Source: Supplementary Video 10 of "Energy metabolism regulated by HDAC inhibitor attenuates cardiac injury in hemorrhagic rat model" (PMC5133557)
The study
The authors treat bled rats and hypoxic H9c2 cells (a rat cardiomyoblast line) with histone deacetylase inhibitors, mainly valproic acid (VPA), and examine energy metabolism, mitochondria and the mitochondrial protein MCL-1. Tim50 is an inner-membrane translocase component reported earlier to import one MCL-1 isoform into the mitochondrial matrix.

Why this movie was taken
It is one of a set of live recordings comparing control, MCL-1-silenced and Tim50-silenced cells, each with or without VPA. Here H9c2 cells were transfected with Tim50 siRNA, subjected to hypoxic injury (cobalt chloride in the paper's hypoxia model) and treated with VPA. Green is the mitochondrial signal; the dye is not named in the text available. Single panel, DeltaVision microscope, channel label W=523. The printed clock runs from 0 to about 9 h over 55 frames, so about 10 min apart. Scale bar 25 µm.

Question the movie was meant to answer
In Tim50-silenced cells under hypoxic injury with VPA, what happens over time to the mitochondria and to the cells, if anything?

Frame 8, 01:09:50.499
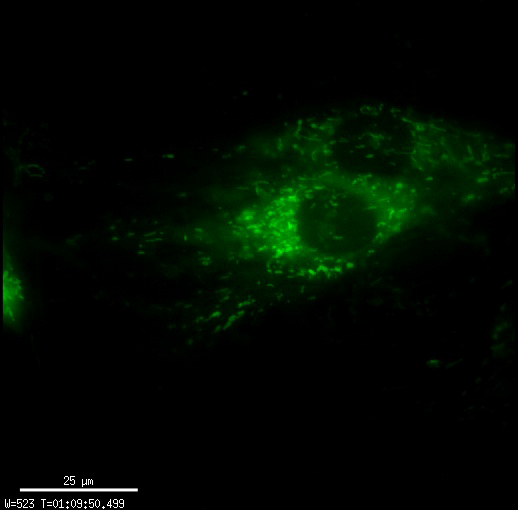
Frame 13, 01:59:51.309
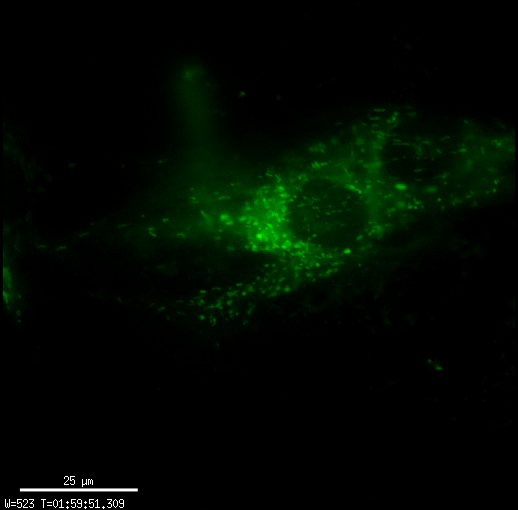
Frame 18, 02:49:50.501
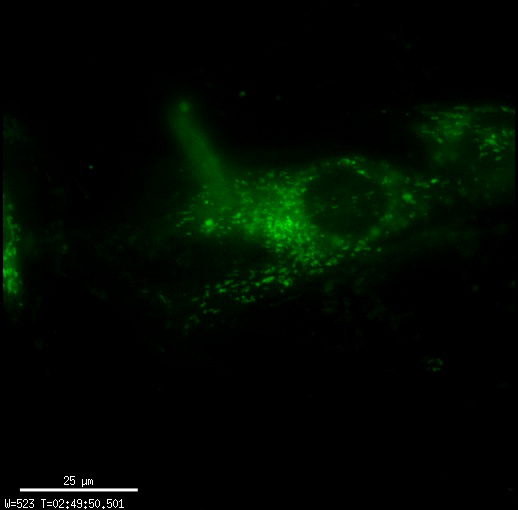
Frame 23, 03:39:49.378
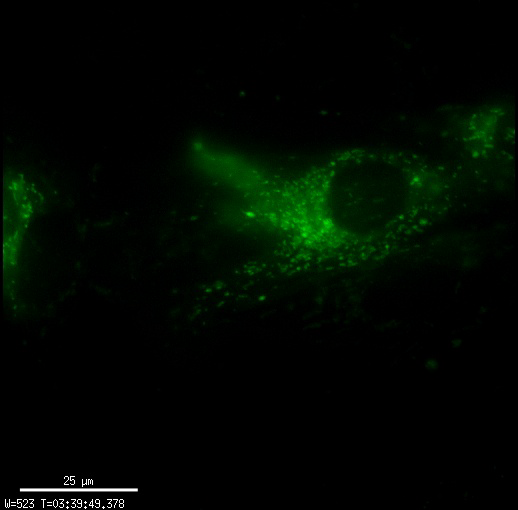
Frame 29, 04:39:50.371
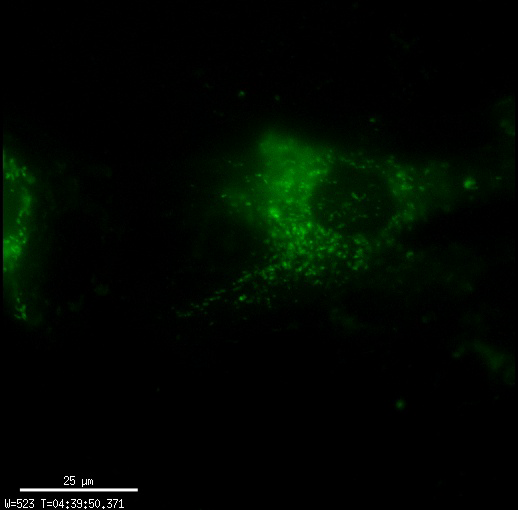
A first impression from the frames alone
A stranded mitochondria-labelled body stays put for about three hours, sometimes looks like a ring, then shifts abruptly, compacts and fades. Seen: after the faint row of mitochondria thins out, one small labelled body stays near one position from about frame 5-7 to frame 24. It looks ring-like or irregular in frames 14-18. Between frames 25 and 27 a compact dot appears roughly 9 µm away, moves a few micrometres more by frame 28, then holds still, dims by frame 31 and is not seen by frame 33. The notes follow a different stationary mitochondrion, on the upper cell's track. Established: migrating cells can leave damaged mitochondria in migrasomes on retraction fibres, and cells can release or take up mitochondria. Inference: this could be a mitochondrion left in a retraction fibre or migrasome, later pulled or picked up by the faint cell that enters this side around frame 28. It could also lie in a very dim living process. The identity of the object across the frame 25-27 jump is not certain.

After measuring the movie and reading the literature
Snapped cell process strands a mitochondria-filled body
In one event in one movie, a line of mitochondria between cells breaks within ten minutes and leaves a labelled body a few micrometres long that stays put for over three hours, shrinks to a 2 µm ball, drifts away and is suddenly lost from view.

This is one event in one movie, without membrane marker, brightfield or z-stack, so what the body is and how it ends cannot be settled.

The first reader saw a small labelled body outside any obvious cell that sat still, looked ring-like, jumped, compacted and faded. The full frames confirm the body and correct two details.

Its origin is visible. In frames 1-4 a line of bright beads crosses the gap, with a faint thread toward the bright cell. The larger beads match that cell's tail mitochondria and exceed those of the dim cell at right. Between frames 4 and 5 the left half of the line disappears completely and the right half becomes one body of similar total signal. The simplest reading is a thin process that broke. Recoil of the left half is not shown: the spot where it might have gone was already bright in frame 3.

The remnant keeps its place for over three hours. Its form fluctuates: a string in frame 10, a clear beaded ring in frames 12 and 18 only, then rounder. From frame 24 it moves. The supposed jump is a continuous path through frames 25, 26 and 27, with one such body in the area and similar signal. It is then a ball about 2 µm across. It does not fade gradually: it is bright in frame 32 and a blur in frame 33. Lift-off, uptake by the arriving dim cell, or rupture all remain possible.

A mitochondria-bearing remnant of a broken process is the best explanation (0.7). Published migrasomes have a similar life course, and migrasome-mediated expulsion of mitochondria is reported in an injured cardiac model that includes H9C2 cells. A strict migrasome is less likely (0.25): the body is longer than 3 µm in 14 of 20 stationary frames, and it was born abruptly. A living process too dim to see is the main rival. In the one comparable case, in Video 6, mitochondria stay separate and are pulled back together, unlike here.

Nothing links the event to Tim50 or VPA. None of five other movies opened shows the sequence, but these are single fields, four movies were not opened, and the detector was a weak test. The passages read in the paper and supplement do not mention it, and Fig. 5d shows cells at 8 h. The supplement names the dye, MitoTracker Green FM, and says the CoCl2 medium was replaced before imaging. What is new is one unmarked time course of a known kind of event.

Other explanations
1. Mitochondria still inside a very dim flat living process (0.18). For: dim-cell mitochondria lie around it and background is clipped to zero. Against: it is brighter than most of those and moves as one compact ball; in Video 6, mitochondria in a process stay separate and are retracted together (one example).
2. A single swollen or donut mitochondrion (0.05). For: ring in frames 12 and 18. Against: several dots, string in frame 10, formed from at least two beads.
3. Debris or floating particle taking up dye (0.05). For: such dots exist (Video 8). Against: traceable to the row.
4. A different object after frame 25 (about 0.02). Against: continuous steps, one body per frame, similar signal.
ENDING, separate question, undecided: lift-off or defocus 0.4, uptake by the arriving dim cell 0.35, rupture 0.25. Frame 33 sum falls to 1192 (1265 in a wider circle), less than small defocus alone would give, although clipping of faint light could explain it. Dots at frames 34-36 cannot be linked.
Bleaching as cause of loss: rejected, the drop is one step after 2899 in frame 32.

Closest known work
Nearest opened: PMC11216834 (passages): cardiac I/R work in AC16, H9C2 and HUVEC lines, TSPAN4-GFP plus MitoDsRed live imaging, migrasome-mediated mitocytosis. Same: mitochondria expelled by cells in an injured cardiac model. Differs: passages read do not follow one body from breakage through ring, compaction and drift. Left as new: only that single time course, without markers.
PMC11473597 (passages): review; migrasomes ~2 µm (0.5-3 µm), attached for hours, carry damaged mitochondria (Jiao 2021, not opened), then rupture or are engulfed. Same life course; differs in slow growth on fibres.
PMC12226421 (passages): isolated HUVEC migrasomes with mitochondria internalised by HUVECs.
PMC12270779 and PMC5362504 (search listings only): migrasomes in myocardial injury; mitochondria transfer by nanotubes.
One search pairing VPA/HDAC inhibition with migrasomes returned nothing relevant; weak evidence.

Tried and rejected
Identity swap at frames 25-27 (unlikely given frame 26). Gradual fading (rejected: frame 32 bright). Repeated frames (none); stage jump at frames 24-28 (none). First dot detector gave no output; rewritten one ran. Second bleaching speck at (242,66) was not found, so only one reference speck was usable. Left-bead recoil to about (250,313): spot reads 9, 15, 48, 35, 57 in frames 1-5, so it was there before the break and recoil is unproven. Linking to dots in frames 34-36: not possible at 10-min spacing.

